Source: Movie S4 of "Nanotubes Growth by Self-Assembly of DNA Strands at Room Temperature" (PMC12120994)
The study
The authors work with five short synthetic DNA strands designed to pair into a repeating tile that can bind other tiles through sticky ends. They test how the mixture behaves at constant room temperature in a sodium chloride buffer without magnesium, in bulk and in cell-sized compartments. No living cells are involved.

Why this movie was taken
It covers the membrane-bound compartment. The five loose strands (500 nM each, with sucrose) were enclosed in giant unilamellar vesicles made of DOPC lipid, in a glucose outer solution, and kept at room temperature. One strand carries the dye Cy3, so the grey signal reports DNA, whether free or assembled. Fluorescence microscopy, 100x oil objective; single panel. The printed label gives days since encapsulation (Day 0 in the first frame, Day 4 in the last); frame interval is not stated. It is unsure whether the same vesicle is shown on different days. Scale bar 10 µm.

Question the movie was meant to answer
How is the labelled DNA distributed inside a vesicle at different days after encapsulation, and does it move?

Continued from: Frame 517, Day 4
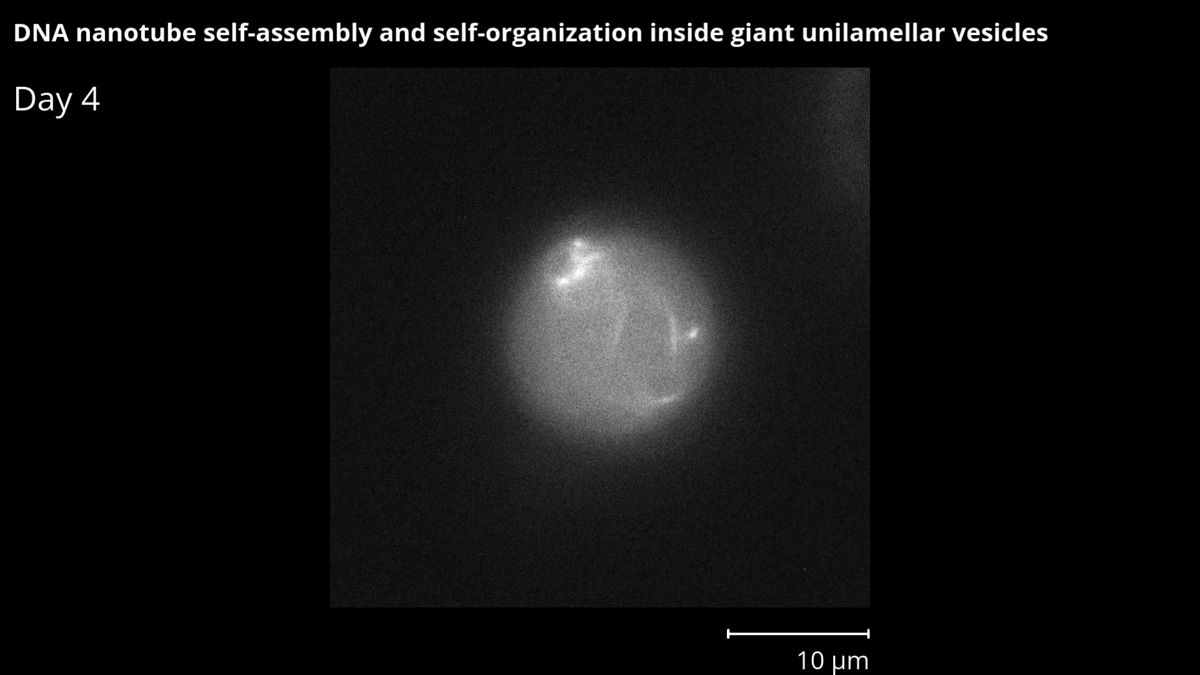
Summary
Five DNA strands, closed inside a lipid vesicle, pair into tiles that probably join through sticky ends into tubes, with sodium screening their backbone charges. Thermal motion then moves the products, while the membrane limits where they can go. At Day 0 almost all the Cy3-labelled DNA is dispersed through the lumen, but a few short filaments, about 2 to 4 µm long, and faint spots already drift through focus. At Day 2 two other vesicles hold filaments, up to about 8 µm long in the larger one, which tilt, shift and cross at a hazy patch. At Day 4 another, probably different, vesicle holds a bright mass at its wall, which opens into branched rods, plus long filaments and an arc of about 10 µm. Diffuse Cy3 persists throughout, so assembly may be incomplete. Growth is never seen directly: it is inferred by comparing days, and changes within a clip fit tubes rotating through focus.

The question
The movie answers partly. Distribution differs clearly between days: nearly even at Day 0 with rare short filaments, dispersed with several long filaments at Day 2, and filaments plus one wall-side mass at Day 4. The DNA does move. Day 0 spots drift and vanish, Day 2 filaments rock through about 20 degrees and swing into a V, and at Day 4 the long filaments swing and flex, the wall spot wanders nearly 2 µm and the mass shifts and changes shape without leaving its region. With one or two vesicles and fifteen exposures per day, and probably no vesicle followed, the movie cannot show that the change is typical or continuous. Without a frame interval, speeds cannot be measured, and a single plane hides motion in depth. Image contrast is scaled differently on each day, so brightness cannot be compared between days.

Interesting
1. The Day 4 mass stays at the wall although no bright rim suggests general DNA binding to the membrane; in other work, adding 200 mM sodium chloride released DNA origami from a DOPC bilayer (PMC4560778). Crowding of tubes, weak adhesion, settling or a small inner vesicle around the mass could hold it. I am fairly sure it stays there in this clip, but not why. Three-dimensional imaging of many vesicles, with a membrane dye, would test this.

2. The two Day 2 vesicles differ in diffuse Cy3, by about 40%, and in visible filaments. Uneven loading or rare nucleation could explain this. Confidence is low with two vesicles and one focal plane. Counting filaments against total Cy3 in many vesicles, with preformed seeds added to some, would separate the causes.

3. One long Day 4 filament curves more tightly than the vesicle, with a radius of about 4 µm, and then straightens to nearly 7 µm. With the 4 to 5 µm persistence length measured for free tile tubes (PMC8196065), thermal flexing could bend it without help from the wall, and tilting in depth could also change its apparent curve. Filaments also curve in the paper's unconfined bulk movie. Confinement may still shape the filament that stays along the wall. Confidence is moderate. Comparing curvature across vesicle sizes and in open solution would test it.

